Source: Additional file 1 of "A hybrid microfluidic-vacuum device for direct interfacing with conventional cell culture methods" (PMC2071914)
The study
The authors build a microfluidic device that is held by vacuum onto cells already growing in an ordinary culture dish, and test whether it can expose them to controlled solutions while they are filmed.

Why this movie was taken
It belongs to a live/dead assay on mouse neural precursor cells (wild-type CD1, embryonic day 12.5 telencephalon) plated on poly-d-lysine and laminin. It shows the control region, where three parallel channels, each 200 µm wide and separated by 100 µm barriers, carry separate streams at 0.3 µl/min. Medium with 50 mM hydrogen peroxide was put in the right reservoir after filming began (exact time not given); the other two held medium without it. All were preloaded with propidium iodide, a dead-cell dye, but this movie is phase contrast only, so the dye is not shown. Images were taken every 1 min; the printed clock runs from 00:00 to 02:00 (read as hours:minutes). No scale bar.

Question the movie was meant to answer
How do the cells in each of the three channels look and behave over the two hours, and do the channels differ?

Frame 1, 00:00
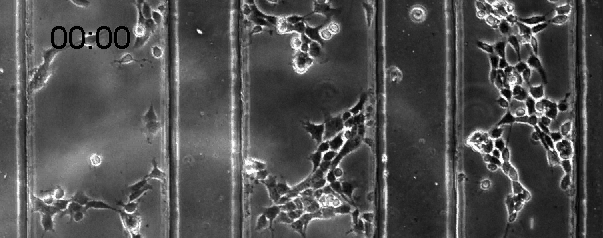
These are neural precursors from the embryonic mouse telencephalon, proliferating cells that can give rise to neurons and glia. They grip the laminin coating through integrins linked to actin and hold onto one another by cadherin-type junctions, so healthy cells spread, extend processes and form chains and clusters. Each channel carries its own stream past them, and the barriers should keep those streams apart. Hydrogen peroxide crosses membranes readily. At 50 mM, far above signalling levels, it would probably overwhelm catalase and glutathione, oxidise lipids and proteins, drain ATP and kill cells by necrosis. The test is whether that injury stays in the channel that receives it.

At the start, most cells in all three channels look intact: they are spread and phase-dark, with pointed processes and sharp edges. The left channel holds sparse chains and a few single cells, the middle two larger clusters, and the right an open network, so density differs before any treatment. Scattered round, phase-bright cells, including a lone one in the left channel, could be dividing, weakly attached or already dying; phase contrast alone cannot say which. Nothing yet marks one channel as injured, making this the baseline for each population.

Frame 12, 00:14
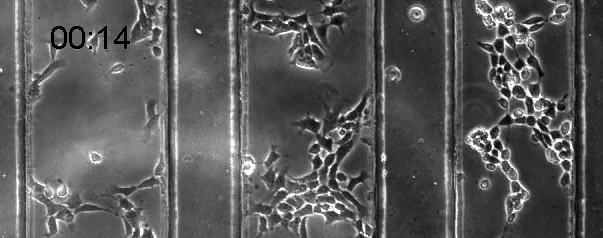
Precursors in the middle channel are actively spreading, so their actin and adhesion machinery is working. Between about 00:04 and 00:08, rounded, phase-bright cells in the upper cluster flatten and darken, and a neighbouring pair does the same; by 00:14 they bear pointed edges and thin sheets. The lower cluster also flattens and sends processes into the gap. Actin polymerisation, probably Rac-driven, would push these edges out while integrins anchor them to laminin. This makes dying unlikely for those bright cells. The pair could be post-mitotic daughters, but near-synchronous flattening of several cells suggests a shared cause, perhaps recovery from device attachment or a change of flow.

Left-channel cells also reshape, and a process-bearing cell shifts its body, though the lone round cell stays mostly round.

The right-channel network is nearly still from the first minutes; its cell bodies become somewhat rounder and more sharply outlined, with little new protrusion. Early peroxide injury to the cytoskeleton or ATP supply would fit. But the network is already this quiet in the first seven minutes, so either peroxide acted almost at once or these crowded cells moved less beforehand; its arrival time is unknown and death is not shown.

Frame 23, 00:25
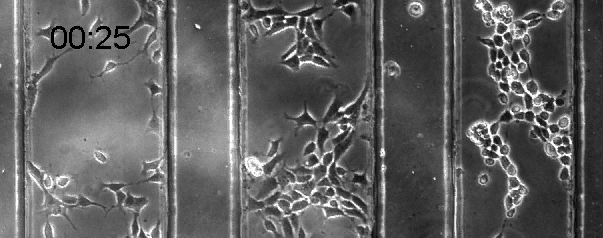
The channels now differ clearly in motility: precursors in the left and middle channels keep remodelling, while the right-channel network changes little and only by pulling in. In the middle, a cell at the cluster's edge holds a star shape with several processes as its neighbours shift, and the upper cluster opens into pointed edges. This takes continuous actin turnover and adhesion renewal, so these cells have ATP to spend. A bright clump beside the wall moves inward, perhaps pulled by a neighbour. On the left, a bipolar cell extends its processes, and the lone round cell drifts slightly and becomes oval.

In the right channel, a tapered cell at the upper cluster's edge withdraws between 00:14 and 00:17; its broad dark tip collapses and its body rounds, leaving a thin thread still stretched toward its neighbour at 00:25. Such a thread resembles a retraction fibre, left where the tip stayed attached as the body shortened. No new processes appear. Round, probably floating cells touch the network at 00:18 and 00:19, then are gone, so the network stays anchored as loose cells pass. Peroxide is known to inactivate GAPDH [PMC11668361], and oxidative stress can drain NAD and then ATP, partly through PARP [PMC3872437], which could stall protrusion before membranes fail. Loss of protrusion alone is not death.

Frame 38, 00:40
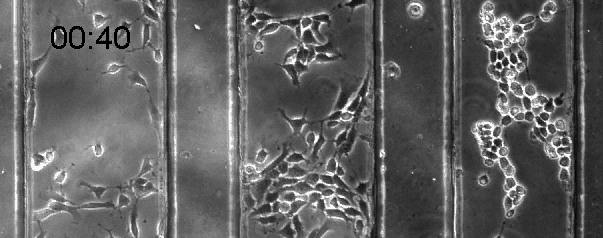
Precursors in the left channel now show that rapid rounding also happens without peroxide. Between 00:27 and 00:30, a long cell stretched from the wall to the lower chain shortens and gathers with its neighbours into a bright clump. A thin strand still links clump and chain at 00:37, but is no longer evident at 00:40. Such speed suggests release of an adhesion under tension, with myosin II pulling the cell body in; death is less likely but not excluded. Nearby cells stay spread, and one leaves the opposite wall, moving about 20 µm into the open channel while a long trailing process stays anchored there.

In the middle channel, the bright wall clump shrinks as its cells probably flatten into the lower cluster, while both clusters rearrange and cells keep their processes.

Right-channel cells look rounder and more bead-like, some with paler interiors, and the upper left arm of the network folds inward by 00:40. Weakening cortical tension or swelling from failing ion pumps could explain the rounding; recoil as far adhesions let go could explain the folding. A bright rounded pair lands on the network's edge at 00:29, slips along it at 00:33 and by 00:36 has lodged there as a pale mass, so it was probably loose cells caught from the stream. Persistent, network-wide rounding, rather than rounding alone, distinguishes this channel; membrane rupture remains unproven.

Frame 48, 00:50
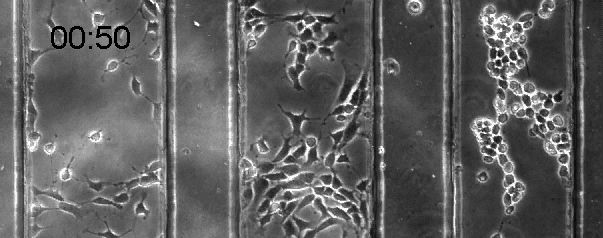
Bright, rounded precursors in the left channel are alive and probing their surroundings, which argues against death as the cause of the earlier retraction. One cell separates from its wall-bound partner by 00:43 and puts out fine processes. The bright cell below extends a thicker process with a dark, enlarged tip that resembles a growth cone, and the lone round cell repeatedly changes its short projections. Actin probably drives this probing, with microtubules supporting the thicker process, while the cell bodies remain weakly spread. Nearby, a compact group stretches into a chain toward the opposite wall.

In the middle channel, cells of the upper cluster rearrange into a narrower downward column, and elongated cells below shift around a gap, so contacts are being remade without the sheet breaking up.

Right-channel cells stay rounded with no clear new processes, and their network starts to come apart. A dark angular cell that bridged the lower left strand and the right arm rounds up and, from about 00:44, draws away from the row it had joined. Rounding probably pulls such neighbours apart as their shared edges shrink, and nothing reaches out to restore the link. Live round cells elsewhere make this one-way loss more telling than roundness. It fits sustained peroxide injury; membrane rupture is still not shown.

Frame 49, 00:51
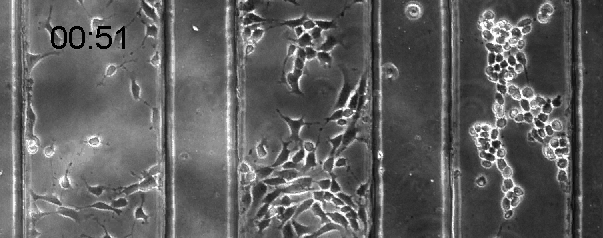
Precursors in all three channels keep their states over this single minute, and the right-channel network shows no independent movement. All the cells move together with the barriers, so this is a shift of the view rather than migration. A small focus change probably also explains why the upper cells of the left-hand cluster in the right channel look more distinct, and why two bright left-channel cells look dimmer, so neither counts as lysis or renewed spreading.

Right-channel cells keep their neighbours and gain no processes. They differ from one another: some are pale and round, others dark and compact, and one dark cell carries a small knob in both frames. That mix could reflect unequal swelling, shrinkage or blebbing under peroxide, but one minute is too short to separate a stalled bleb from a slow one. The static network fits the earlier injury reading without adding proof of death. Middle-channel cells remain spread and star-shaped.

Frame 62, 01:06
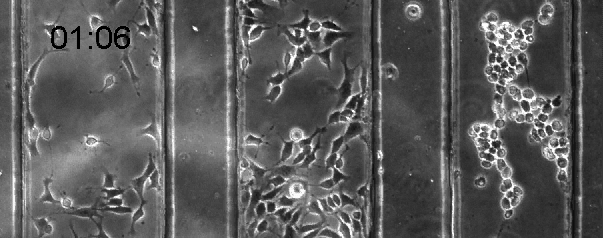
Two precursors in the middle channel round up in place, probably to enter mitosis. One in the lower cluster goes from a bright-edged spindle at 00:55 to a ball by 00:57, then stays very bright. Above it, the star-shaped cell still has its processes at 00:57, is pear-shaped at 01:00 and is a smooth ball by 01:02. In dividing cells, RhoA-driven cortical tension and osmotic pressure produce such rounding as adhesions loosen. Neither has cleaved by 01:06, so detachment or death remains possible, but their neighbours keep moving and the upper cluster extends its pointed column.

In the left channel, the wall-bound bright cell flattens along the wall by 00:57. Its former partner returns to it, trailing a long, fine thread, while the bright cell below loses its thick process and crawls to the chain. The lone cell probes without travelling.

Right-channel cells stay rounded with no new processes; the upper group creeps together by a few micrometres and the gap at the broken bridge widens, as expected of cells drawing in rather than migrating. In the companion propidium iodide movie of this region, only about two more nuclei in this channel become labelled over this interval. Most of these cells have therefore lost their shape and protrusions while their membranes still exclude the dye.

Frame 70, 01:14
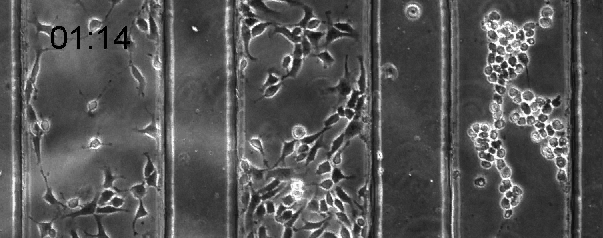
One rounded precursor in the middle channel's lower cluster now appears to be dividing, which supports the earlier mitosis reading. It stays a single bright ball through 01:12, then becomes two stacked, irregular lobes by 01:13–01:14, about 16 minutes after it rounded. An actomyosin ring probably pinched it in two, although blebbing could look similar until the lobes separate and respread. The round cell above has not cleaved.

In the left channel, a small cell crawls some 40 µm toward the lone cell, judged against the channel width. It sheds its forward process, rounds, then trails fine threads as a dark foot appears ahead. This is fast, and suggests weak adhesion with myosin pulling the body forward, possibly helped by flow. A wall-bound cell and one from the lower chain grow processes toward each other and by 01:14 come within about 10 µm, without clearly touching.

Right-channel cells keep their rounded shapes and grow no processes, so these peroxide-free neighbours still proliferate and migrate while that network does not.

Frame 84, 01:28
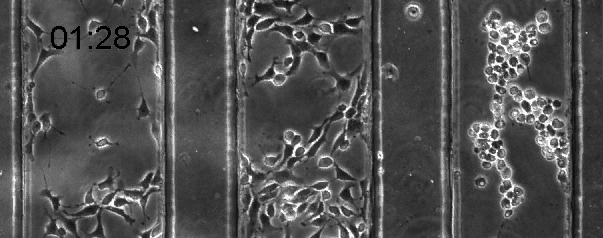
Both rounded precursors in the middle channel have now apparently completed division, so mitosis explains their earlier rounding better than death. The upper one stays a single ball until 01:21, turns oval and mottled at 01:22–01:23 and is two joined daughters by 01:24, probably after anaphase and actomyosin-ring cleavage; by 01:28 the daughters begin to darken. The lower pair's bright lobes fade from 01:19 as they probably re-adhere and flatten among their neighbours. The upper cluster extends a process that seems to reach the lower cluster by 01:28.

In the left channel, a spindle-shaped cell travels about 40 µm along the opposite wall, trailing a long thread. The small crawling cell reverses, apparently following a new long process, and the lone cell elongates. The wall-bound and lower-chain processes never join firmly: at most a fine thread spans them before the wall cell's process shortens by 01:20.

Right-channel cells grow no processes, yet a rounded pair at the upper arm's tip is drawn about 9 µm toward the cluster by 01:22 as its link shortens; recoil of that tether or a push from the flow could do this without active migration. A dark cell loses its knob at about 01:23. In the companion propidium iodide movie, dye has lain on or beside this cell since 00:07, so passive collapse is more likely than recovery.

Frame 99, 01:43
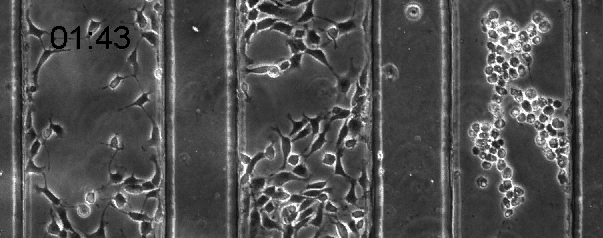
Precursors in the middle channel convert a compact chain into a spread, advancing edge. A bright, rounded pair at the front of the lower cluster, the apparent daughters of the upper division, darkens by 01:31–01:33 and by 01:38 has pointed processes. Neighbours fan out beside it, their tips aimed into the cell-free gap. Integrin re-adhesion and actin-driven protrusion probably drive this, with free laminin favouring outward growth. In the upper cluster, a bright-bodied cell stretches a long process toward the wall.

In the left channel, the long-threaded spindle stops travelling, loses its thread and becomes star-shaped by 01:38, so it switches from migrating to spreading. The lone cell moves about 20 µm and seems to meet a process from the chain by 01:43. The chain itself opens around two cells. One of them, a dark spindle at 01:30, draws in and is a smooth ball by 01:36, still single at 01:43; entry into mitosis would fit, though weakened adhesion or injury is possible. Its bright neighbour stays oval to round.

Right-channel cells grow no new processes. In the companion propidium iodide movie, about seven more nuclei there become labelled in this interval, so membranes are now failing cell by cell, long after protrusion stopped.

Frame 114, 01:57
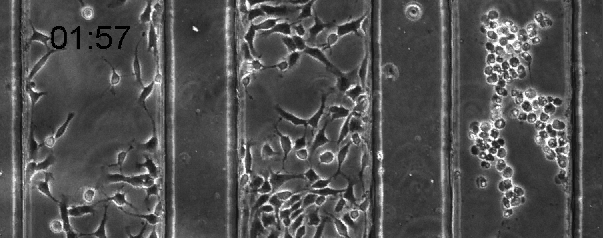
One of the two round left-channel cells divides, so the peroxide-free channel on this side is proliferating too. It stays a single ball to 01:45, is two equal cells side by side at 01:46, about 10 minutes after it became round, and the daughters darken and respread from 01:50 to 01:57. Cleavage by an actomyosin ring followed by integrin re-adhesion would give this sequence. Its bright neighbour stays round. Two more left-channel cells, one in the upper part and one by the lower wall, round into smooth balls by about 01:53, perhaps entering mitosis. The lone cell travels about 25 µm into the chain.

Middle-channel precursors stretch their advancing edge under tension: two front cells extend processes in diverging directions, and by 01:57 their border is a smooth, concave arc, as expected when actomyosin pulls between fixed adhesions. In the upper cluster, the bright-bodied cell reaches the wall by 01:52, leaving a fine thread, and shows two bright lobes; division or gathering of its retracted process could explain them. A round cell in the lower cluster grows larger and brighter without cleaving.

In the right channel, the pale pair at the upper arm's tip abruptly shrinks and darkens between 01:43 and 01:46. In the companion propidium iodide movie, dye then rises at that place from 01:46 to 01:50, so sudden collapse here accompanies loss of the membrane barrier.

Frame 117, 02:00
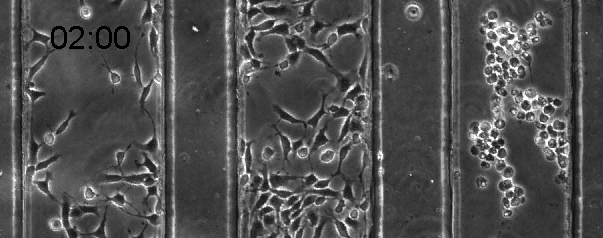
Precursors in the middle channel hold their front under steady tension: the concave arc keeps its shape for three minutes while cells behind it remodel, as expected if its anchoring adhesions are stable. In the lower cluster, an angular cell becomes rounder and brighter-edged by 02:00, perhaps raising cortical tension for mitosis or only loosening its grip. The larger bright cell remains uncleaved.

In the left channel, an elongated cell anchored at the wall advances its tip about 15 µm into open space. The round cell beside the recent daughters becomes slightly angular, possibly starting to respread, and the two newer balls stay uncleaved.

Right-channel cells stay rounded without processes. Over two hours, the outer channels have diverged in behaviour: left and middle cells migrate and apparently divide, while the right network rounds, loses links and stalls. The companion propidium iodide movie of the same region now shows about 32 labelled objects in the right channel, against about nine at 00:50, and no rise in the other two. Peroxide injury confined to its stream fits best, probably through ATP loss and oxidative damage. Many right-channel cells still exclude the dye, and initial density and early motility also differed.

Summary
Neural precursors move by extending actin-driven processes, gripping laminin through integrins and pulling with myosin, which all takes ATP. At 00:00 most cells in all three channels are spread. Middle-channel cells flatten between 00:04 and 00:08, then remodel continuously. Two round up (by 00:57 and 01:00–01:02) and apparently divide (01:13–01:14 and 01:24), and an edge spreads into the gap from about 01:31, forming a tense arc by 01:57. Left-channel cells retract, probe, crawl and reverse; one rounds by 01:36, divides at 01:46 and respreads, and two more round up late.

Right-channel precursors show little protrusion from the first minutes. They withdraw processes from 00:14, are widely rounded by 00:40, and from about 00:44 the network draws in and loses a bridge. By 02:00 many look smaller, darker and more granular. Peroxide probably damaged the cytoskeleton and drained ATP, swelling some cells before they shrank. The companion propidium iodide movie shows membranes failing later, one cell at a time, mostly after 01:28. Middle-channel cells beside the shared barrier stay active, so the injury appears confined to one stream.

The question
Yes, the channels differ. Left and middle precursors stay motile for two hours, and both populations apparently divide. Right precursors stop protruding, round up and pull together without migrating. Frames 00:00, 00:40 and 02:00 show the divergence; 00:57–01:28 and 01:34–01:57 show the divisions. Phase contrast alone answers for shape and behaviour. The companion dye movie adds survival: labelled objects in the right channel rise from about nine at 00:50 to about 32 at 02:00, with no rise elsewhere, so rounding precedes membrane rupture and many cells are still unlabelled at the end. Cause is less certain: peroxide arrival is not marked, the right network was denser and already quiet at the start, and each condition has one channel.

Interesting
1. A thin thread beside the upper right-channel cluster forms when a tapered cell withdraws at 00:14–00:25, and seems to persist to 02:00. It looks like a retraction fibre that nothing pulls in; oxidised cytoskeleton or residual adhesion could hold it. The origin and persistence are clear; the cause is a guess. Test: stain actin and integrins, then raise the flow.

2. Right-channel cells fail at different times. A pale pair at the upper arm's tip collapses at 01:43–01:46 and the dye rises there from 01:46 to 01:50, while neighbours stay unlabelled. Antioxidant capacity or cell-cycle stage may set the timing. I am fairly sure of the order in this pair. Test: image propidium iodide with ATP and redox sensors in the same cells.

3. Sparse left-channel cells migrate in bursts: a leading process extends, the body lags, and some cells reverse or stop and spread. This resembles saltatory neuronal migration, so some may be young neurons, although at least one neighbour divides. Movement is clear; identity is uncertain, and flow may contribute. Test: label nuclei, stain nestin and doublecortin, inhibit myosin II and reverse the flow.

